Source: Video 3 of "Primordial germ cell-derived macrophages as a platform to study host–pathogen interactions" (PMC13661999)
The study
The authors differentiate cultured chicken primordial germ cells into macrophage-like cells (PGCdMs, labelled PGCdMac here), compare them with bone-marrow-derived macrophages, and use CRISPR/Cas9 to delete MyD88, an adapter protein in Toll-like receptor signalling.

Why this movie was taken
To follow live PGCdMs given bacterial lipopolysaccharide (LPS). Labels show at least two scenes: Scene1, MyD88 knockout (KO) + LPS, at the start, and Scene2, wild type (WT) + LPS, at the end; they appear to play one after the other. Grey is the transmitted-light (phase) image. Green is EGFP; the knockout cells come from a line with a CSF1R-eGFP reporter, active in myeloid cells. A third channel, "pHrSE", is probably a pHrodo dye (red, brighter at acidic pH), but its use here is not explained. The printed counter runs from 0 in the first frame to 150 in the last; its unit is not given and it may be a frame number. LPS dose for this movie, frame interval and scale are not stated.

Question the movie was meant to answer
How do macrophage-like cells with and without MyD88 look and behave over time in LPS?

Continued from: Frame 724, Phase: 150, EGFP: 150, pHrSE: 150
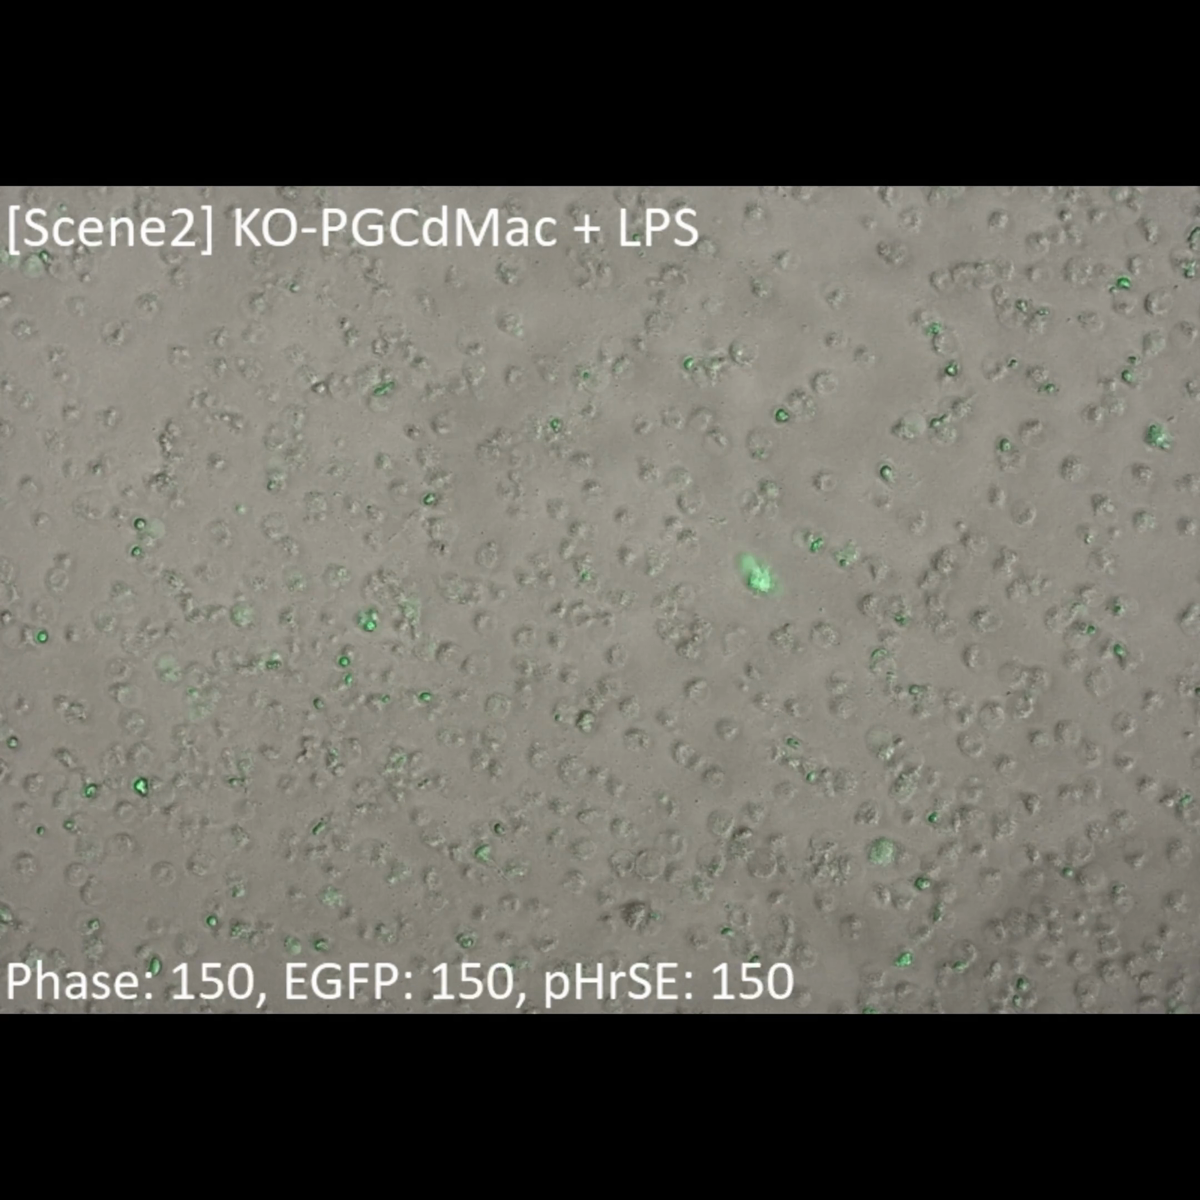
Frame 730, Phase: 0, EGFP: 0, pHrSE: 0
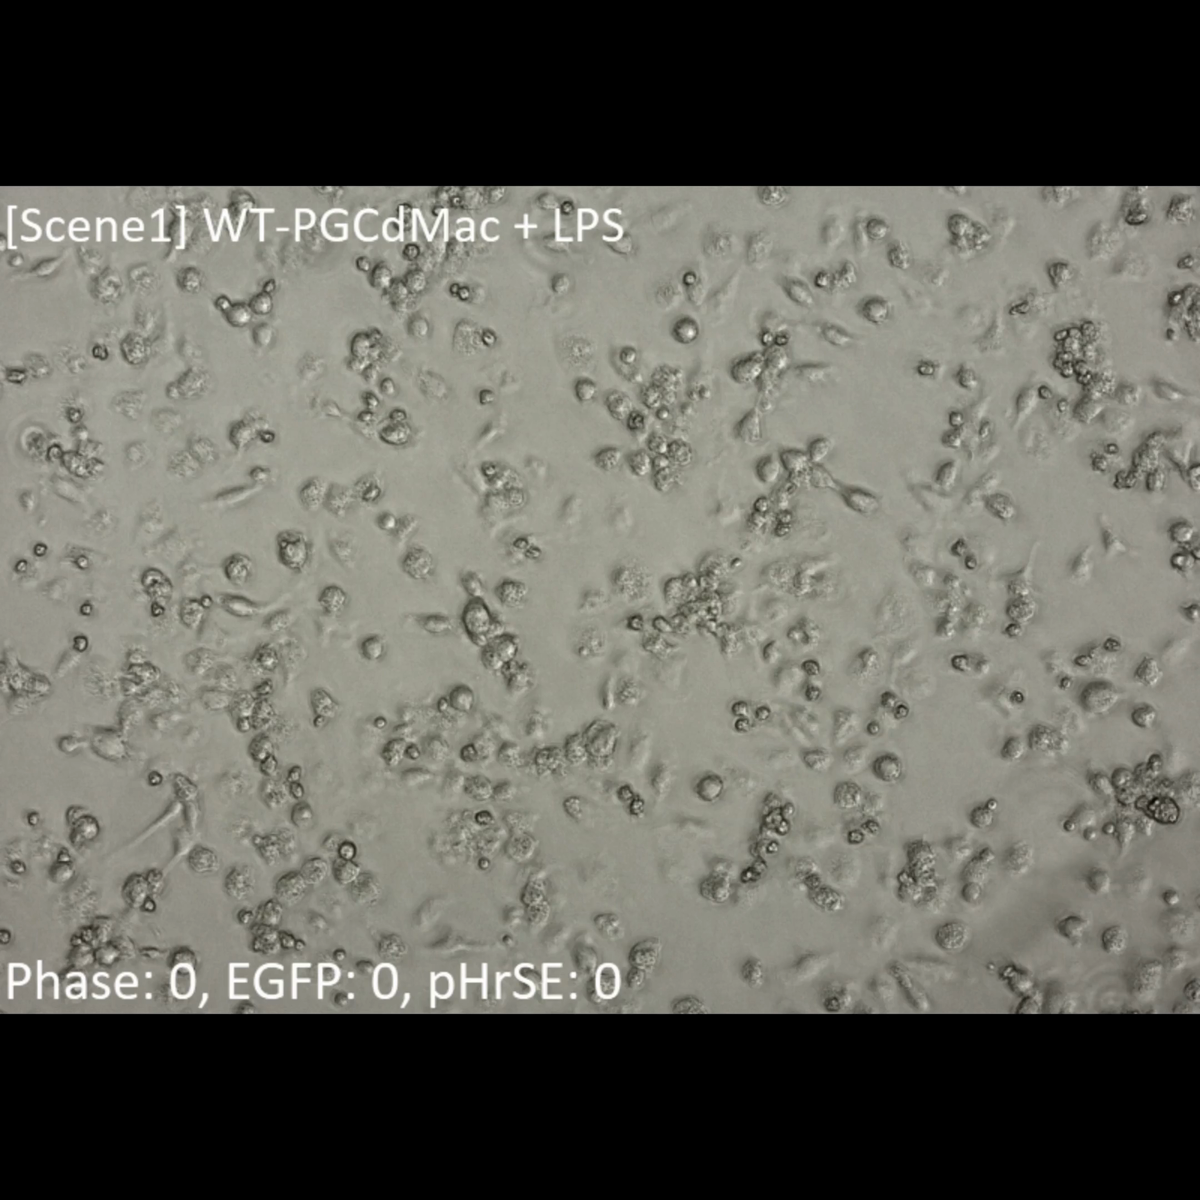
The macrophages now in view have working MyD88, so in principle LPS can drive their TLR4–MyD88–NF-κB pathway. This is a new wild-type culture, not a recovery of the knockout one.

It starts in a different state from either knockout field. Fewer cells are spread, with only scattered spindle-shaped, branched or flat ones still holding the surface, while many are round and granular or piled into clumps among small, dense round bodies. Clumping could reflect early MyD88-dependent activation, but wild-type cells in the companion bead movie, with no LPS in their label, also begin round and clumped, so the line, its differentiation or its seeding is the likelier cause. The dense bodies are probably dying cells or fragments, though small undifferentiated cells are possible.

No EGFP is evident, most simply because these cells lack the reporter, so leakage cannot mark membrane failure here; shape and phase contrast must do so. Because the starting states differ, later timing must be compared cautiously. The test is whether the spread cells also round up near 30.

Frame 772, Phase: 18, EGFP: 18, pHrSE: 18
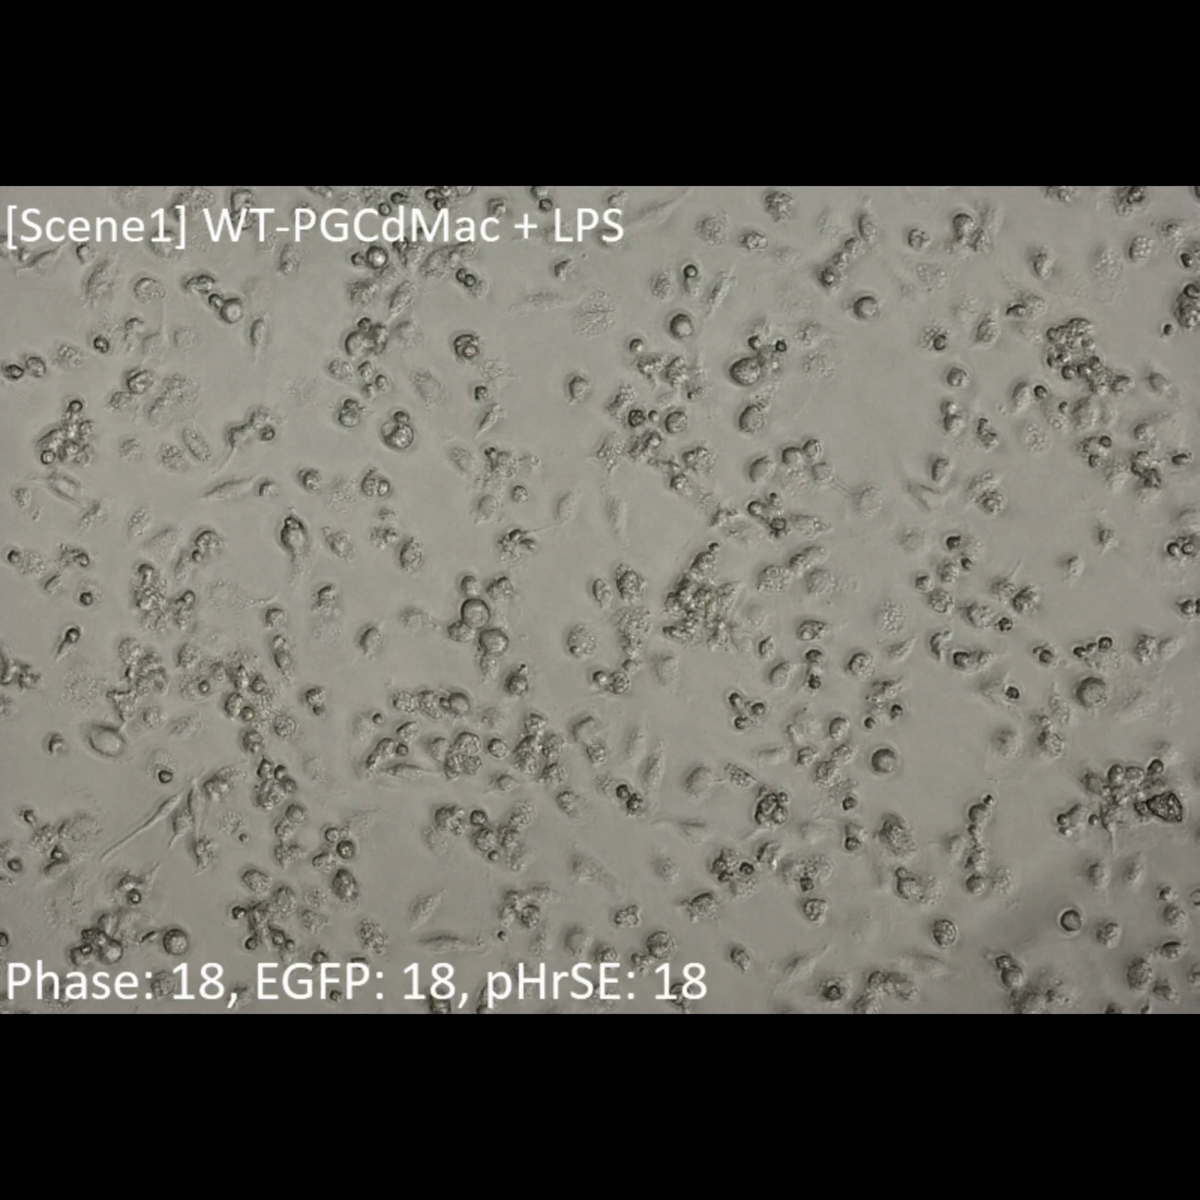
The wild-type macrophages are alive and moving, reshuffling their contacts rather than collapsing. Clumps loosen and re-form: a row of round cells near the middle breaks into a granular cluster and a separate cell, while a chain lower down splits into a compact knot and scattered cells. The knockout cells showed little net migration at this stage, so MyD88 signalling could be promoting motility, but differences in adhesion and starting state could also explain it.

A few cells change their grip on the surface. One smooth round cell becomes low and pale by about 5 to 8 and stays so, probably by flattening, though early lysis can look similar. A branched cell keeps its long processes. Foamy, granule-filled cells are common, perhaps loaded with endocytic vesicles or lipid, but no pHrSE signal shows acidified cargo.

Some small dense bodies barely move and are not visibly cleared. There is no general rounding yet, but the knockout cells were also still spread at 18.

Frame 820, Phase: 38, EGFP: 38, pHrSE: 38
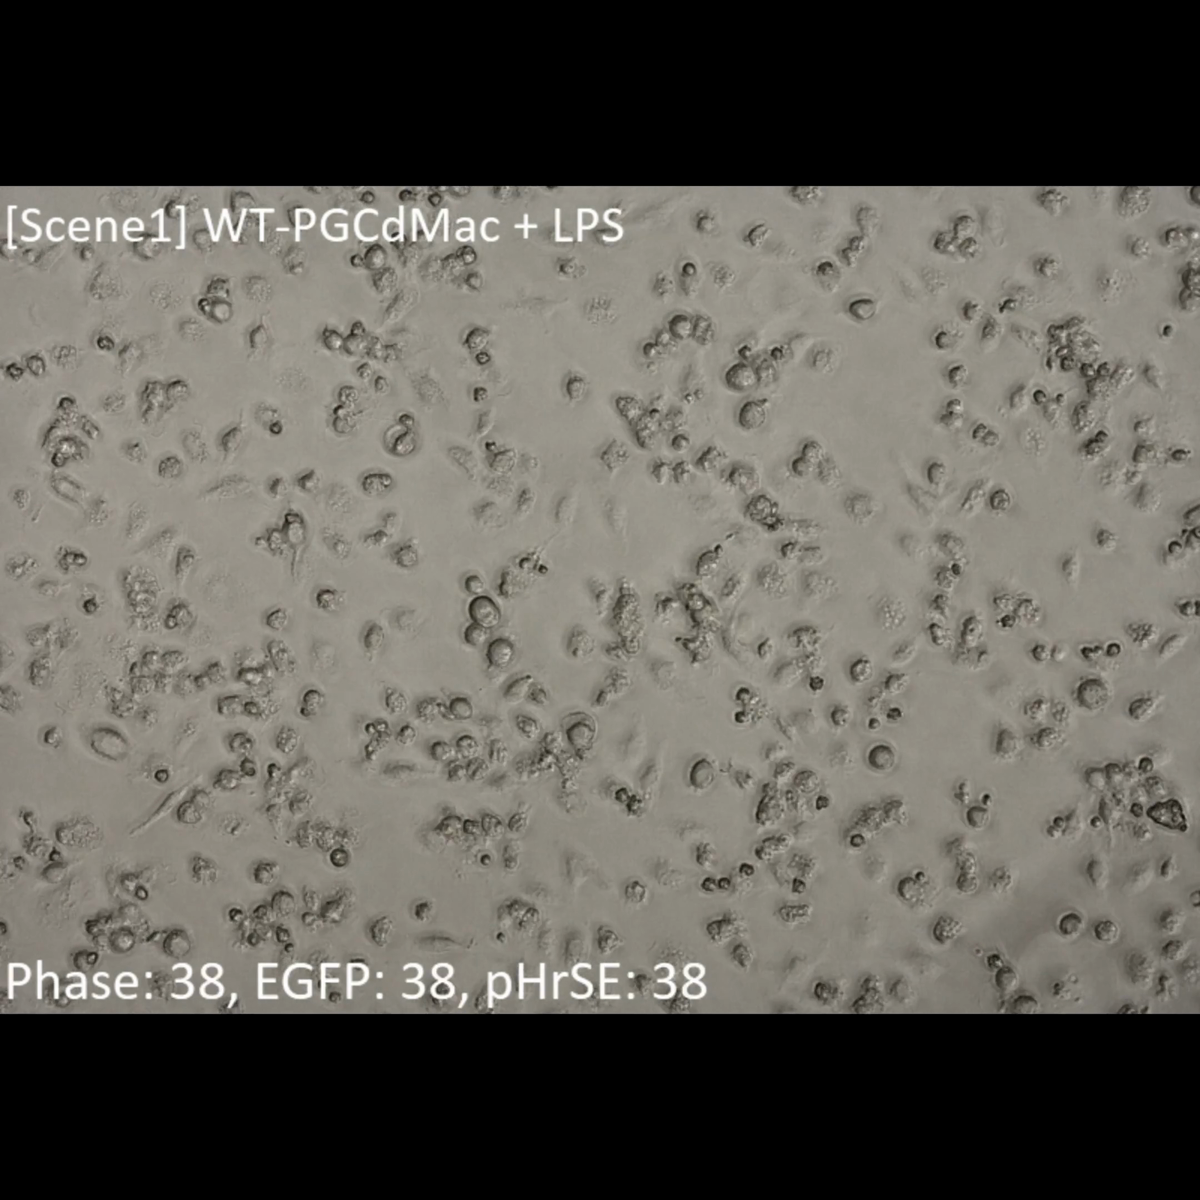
The wild-type macrophages pass the point at which the knockout cells collapsed without a matching wave of rounding. Several spindle-shaped and flat cells still hold the surface at 38, and neighbours keep rearranging: the central clump opens into a looser, branched cluster, while nearby granular cells gather into a column. Working MyD88 could support survival through NF-κB targets, but many of these cells were round from the start, leaving fewer that could visibly collapse.

Individual cells do change. The branched cell keeps its long process to 33, then draws much of it in by 38. Near the middle clumps, an angular, folded cell balloons between 23 and 28 into a large, clear-walled body with its contents pushed to one side, and stays that way. A giant vacuole or a fluid-filled membrane blister would fit; the latter could precede lytic death, but phase contrast cannot distinguish them. Small dense bodies remain, and no convincing pHrSE signal indicates acidified cargo.

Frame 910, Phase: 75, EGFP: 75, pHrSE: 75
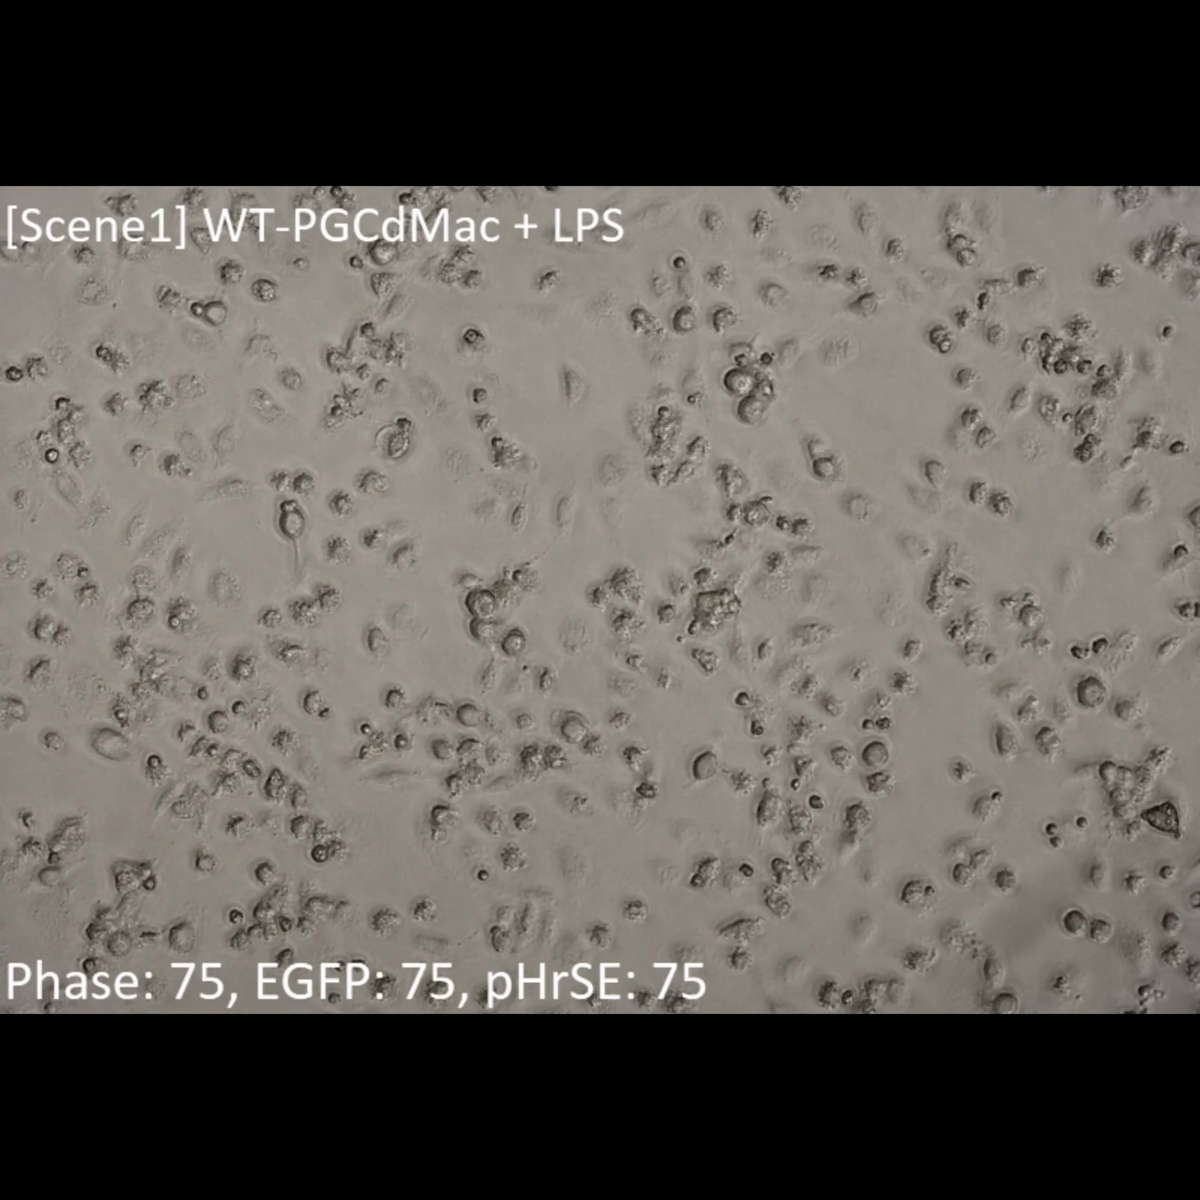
The wild-type macrophages keep moving through the interval in which most knockout cells lost their rims and EGFP, with no comparable culture-wide collapse by 75. Their groups change in both directions: the loose central cluster tightens into a compact mass by 50 and stays compact, while the granular column beside it lengthens by 43, then breaks into separate cells by 55. Clumps nearer the lower left also disperse, so the activity is continual making and breaking of contacts rather than steady aggregation.

Motility this late implies working actin and energy supply, consistent with MyD88-dependent survival, though different starting states and the missing untreated control leave that unproven. Many cells are now compact and rough-edged; these may be ruffles, but blebbing from stress would look similar.

The ballooned cell changes shape but persists to 75, so swelling did not lead promptly to rupture. One oval cell still trails a long process, and pale flat cells remain attached. No pHrSE signal is evident.

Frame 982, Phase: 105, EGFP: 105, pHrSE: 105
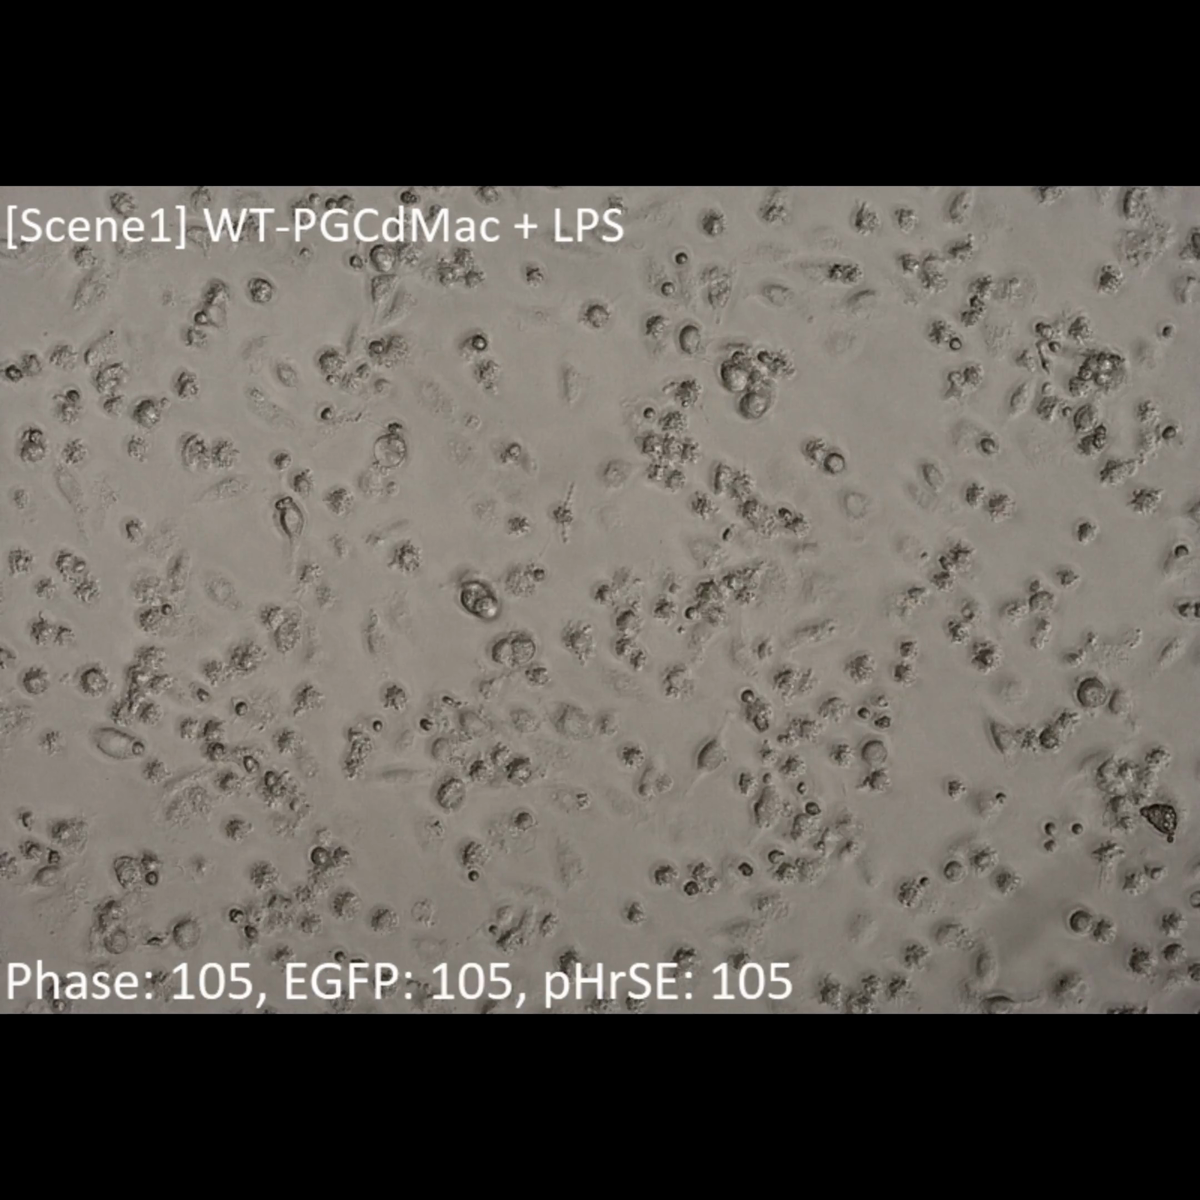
The wild-type macrophages are still moving at 105, when most knockout cells had become inert remnants, but they have slowed: about an eighth of them now shift by more than about a fifth of a cell width in 5 counter units, against a third at the start. Continued movement makes ruffling more likely than terminal blebbing in many of the rough-edged cells, though stress in some is not excluded. It fits MyD88-dependent survival, but starting state still confounds the comparison, and the slowing suggests that these cells too are under some strain.

Clumps keep exchanging members. The compact central mass opens from about 85 into a loose, branched group by 105, while a loose group toward the upper right pulls into a tight ball by 100. Small granular cells do most of the moving, while a trio of large, smooth round cells and many pale flat cells stay near their places, perhaps reflecting different maturation or adhesion.

The ballooned cell loses its clear wall between about 83 and 90 and is a low, pale, irregular patch by 105. Its membrane may have failed, or it may have flattened. One elongated cell rounds up by 85 beside a granular partner. No pHrSE signal appears.

